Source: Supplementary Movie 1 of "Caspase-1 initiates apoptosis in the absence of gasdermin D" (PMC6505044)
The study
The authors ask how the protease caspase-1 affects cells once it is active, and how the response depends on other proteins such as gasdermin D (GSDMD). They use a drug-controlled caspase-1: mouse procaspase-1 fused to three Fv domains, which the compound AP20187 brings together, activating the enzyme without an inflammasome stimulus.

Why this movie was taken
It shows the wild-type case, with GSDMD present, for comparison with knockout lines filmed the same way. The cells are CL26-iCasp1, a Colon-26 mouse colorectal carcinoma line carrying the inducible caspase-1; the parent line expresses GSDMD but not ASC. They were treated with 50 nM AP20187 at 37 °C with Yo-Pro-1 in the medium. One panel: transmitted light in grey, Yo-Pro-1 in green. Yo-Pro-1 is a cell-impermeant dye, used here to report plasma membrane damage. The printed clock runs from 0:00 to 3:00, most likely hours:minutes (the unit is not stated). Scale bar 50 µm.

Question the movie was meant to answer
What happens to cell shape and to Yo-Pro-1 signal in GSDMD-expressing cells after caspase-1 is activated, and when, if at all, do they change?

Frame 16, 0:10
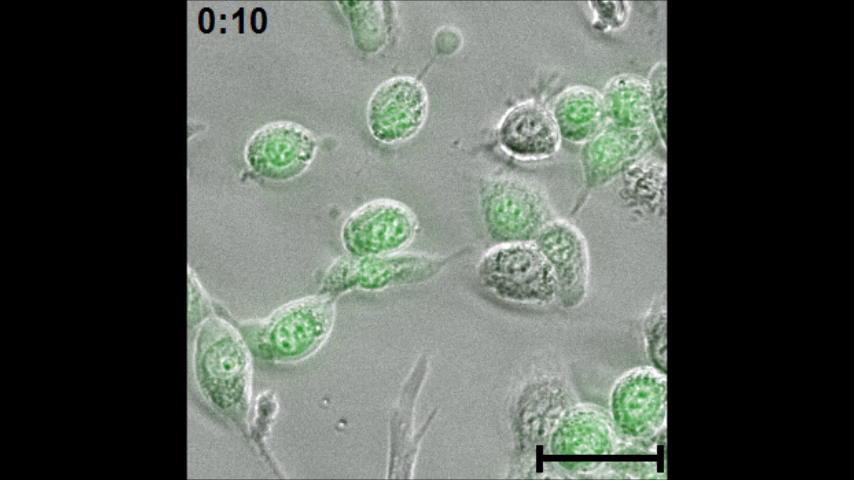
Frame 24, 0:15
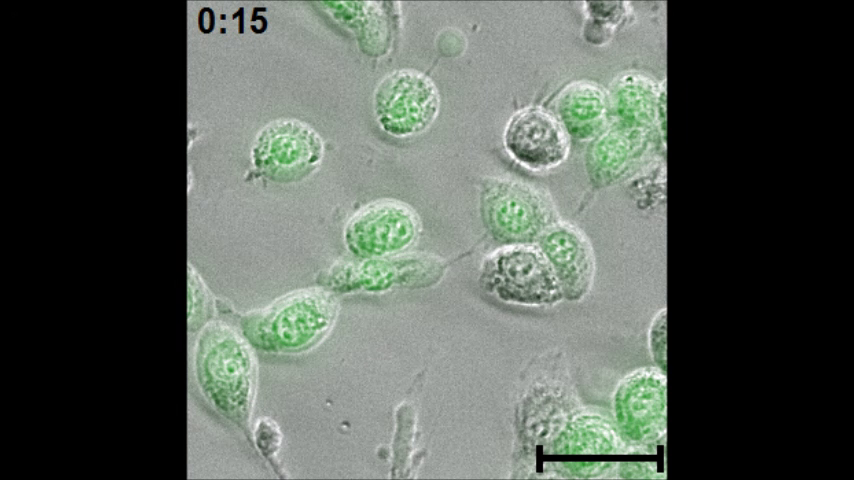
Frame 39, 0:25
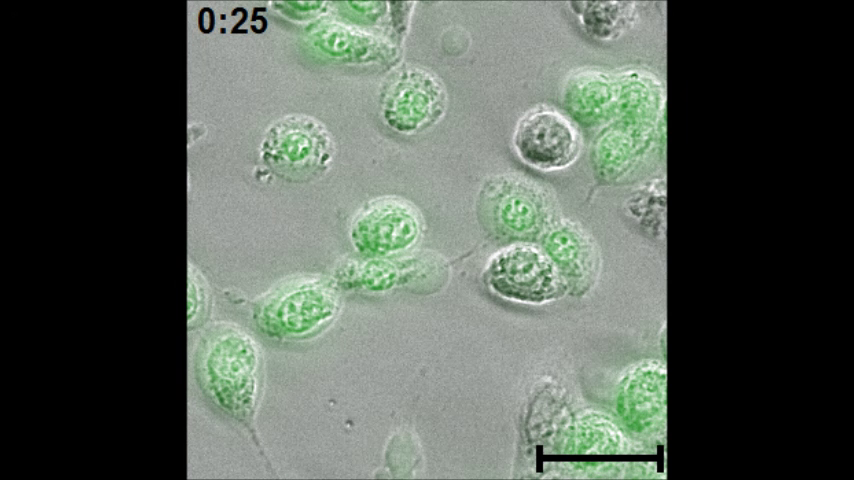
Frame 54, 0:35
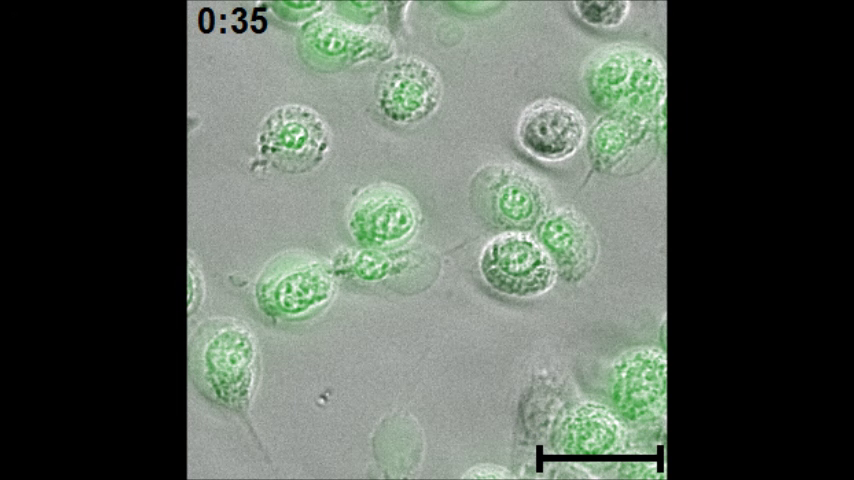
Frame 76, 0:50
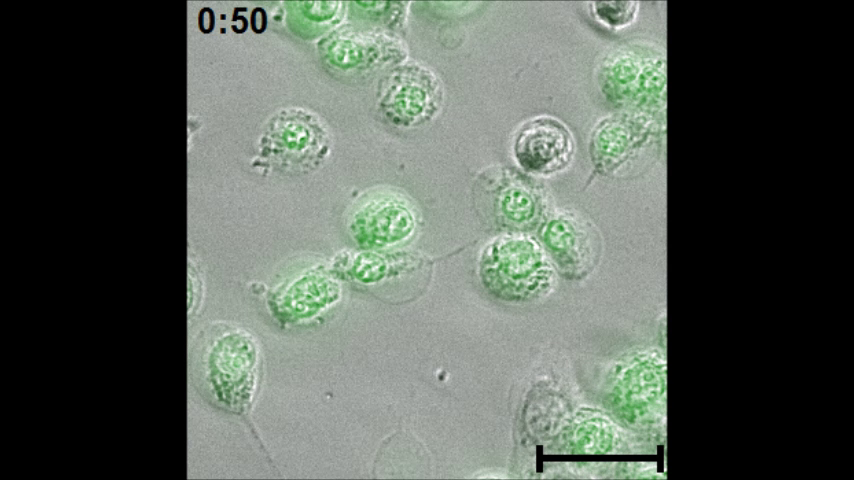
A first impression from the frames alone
Cytoplasmic Yo-Pro-1 loss follows dye entry by a very variable delay, suggesting a second event. Seen: the far-left cell stains by 0:05 and its cytoplasm has largely paled by about 0:25-0:35. The cell above the elongated central cell also stains by 0:05 but keeps cytoplasmic signal until about 1:20. The oval cell stains around 0:30-0:50 and pales at about 1:20-1:35. Nuclei keep their signal. Established: in other cells gasdermin pores and later plasma membrane rupture are separable. Inference: the cytoplasmic signal may be RNA that escapes only when larger openings form, so its loss could time a second step that does not simply follow the first. RNA decay, dilution by swelling, bleaching and focus are rivals.

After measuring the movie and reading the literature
Dying cells lose cytoplasmic dye after variable delays
In one movie of nine cells dying after caspase-1 activation, six took up a nucleic-acid dye equally fast, yet the dye signal outside the nucleus faded about 25 to 35 minutes into the movie in three of them and only after about an hour or more in the other three.

What made the loss happen cannot be tested in this movie: no large-molecule marker, cytosolic protein or inhibitor was filmed. What can be tested is whether the loss of dye from the cytoplasm really comes at different times in different cells, and it does.

The file needs repair first. It holds 37 time points 5 min apart. Green is blended over transmitted light and clipped, so bright nuclei cannot look brighter. Brightness also steps by about 20% at 0:45, 0:50, 1:00, 1:20 and 1:40; where readable, the other movies step at the same clock times. These are acquisition or export effects, and they overlap the windows the first reader gave for two of the three named cells.

The cleanest test avoids them. Between 0:15 and 0:40 brightness settings are constant. Six of nine tracked cells had filled with dye by 0:10 at indistinguishable rates. In three, including the far-left cell, the bright area roughly halves or more by 0:40; in the other three, including the cell above the central one, it does not shrink. Across 20 choices of threshold and correction the three early cells always precede the other six. Median half-falls run from 0:25 to about 1:35; the latest is the oval cell, which also filled late and slowly. Two cells, C2 and C5, change class in an outer-band readout, and C6 and C7 depend on threshold, so individual times are soft.

Simple artefacts explain little of this. Bleaching would not spare neighbours, and summed signal in two early cells falls 34-39% at equal gain, which swelling alone would not do. But clipped nuclei could hide dye moving from RNA to DNA.

The likeliest account is cytoplasmic RNA escaping as the membrane fails at larger scale. The authors' bulk data fit: ATP peaks at 30 min while most LDH comes between 0.5 and 1 h (Supp. Fig. 3f), and they argue for pores before lysis. Against a sharp second event, two early cells pale slowly, and delay tends to follow entry speed (p 0.054). Slow leak or RNA breakdown stays open. One Gsdmd-knockout cell also goes from diffuse to compact staining, so GSDMD may not be required.

Nearest in print is PMC5682879: macrophages begin losing cytosolic protein 4-5 min after Sytox Blue entry. What is left is a longer, variable lag in a carcinoma line, seen with the dye itself, in nine cells of one movie.

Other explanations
1. Slow leak through the first pores or RNA breakdown inside the cell, without a distinct second event (30%). For: slow falls in C1 and C2. Against: C10 falls from 1785 to 826 px in 10 min. Cannot be separated from escape here.
2. Dye moving from RNA to nuclear DNA (10%). For: nuclei remain bright. Against: C2, C6 and C10 nuclei do not brighten once unclipped, but nuclei are clipped while the fall happens, so it is not excluded.
3. Display gain, clipping, haze or focus (10%). For: real steps in every movie, C2 and C5 disagree between readouts, C3 and C5 are heavily clipped. Against: the early/late split is present before the first step; delay does not track peak area (Spearman 0.19, p 0.63, n=9).
4. Dilution by swelling as the main cause (3%). Swelling is visible, but summed signal falls in C1 and C10.
5. Bleaching (2%). Equally exposed cells pale at different times; unclipped nuclei are flat after 1:40.

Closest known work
PMC5682879 (opened), nearest: single mouse macrophages take up Sytox Blue, then begin to lose cytosolic tdTomato or GFP 4-5 min later; glycine slows the loss and LDH is retained when lysis is blocked. Same: dye entry precedes loss of cytosolic contents in single cells. Left as new: a carcinoma line, the nucleic-acid dye itself as readout, a lag of tens of minutes, and its spread among cells with equal entry (3 early, 3 late).
PMC6294780 (passages opened): single-cell order of events in macrophages; calcium entry 12-15 min before PI. Differs: Sytox/PI entry is taken as rupture, whereas here Yo-Pro-1 entry is early.
PMC6505044 (source, opened): ATP before LDH in the same line, population only.
PMC9754625, PMC8547626 (openings in search results only): NINJ1 and late rupture.
PMC4862650 (opening only): mRNA, but not non-coding RNA, decays in apoptosis; a lead for rival 1.

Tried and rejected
Raw G minus R: rejected, modulated by transmitted light. Reader's times without correction: brightness steps found. Ring r16-20: rejected for C3, C5 and C8, clipped. Automatic tracking of C8 jumped to C7 in early frames; replaced by hand-placed positions. Movie 3 green spot as a steady reference: relative flux drifts 1.66 to 0.62. My earlier statement that C1 and C2 lose half their total signal: weakened, because clipped cores bias totals; replaced by equal-gain totals. Earlier claim of at most 10-min sensitivity: wrong for C6 and C7, which move by up to 40 min with threshold. A check printed nothing; rerun as a check. Searches found no direct report of cytoplasmic RNA-dye loss in pyroptosis.

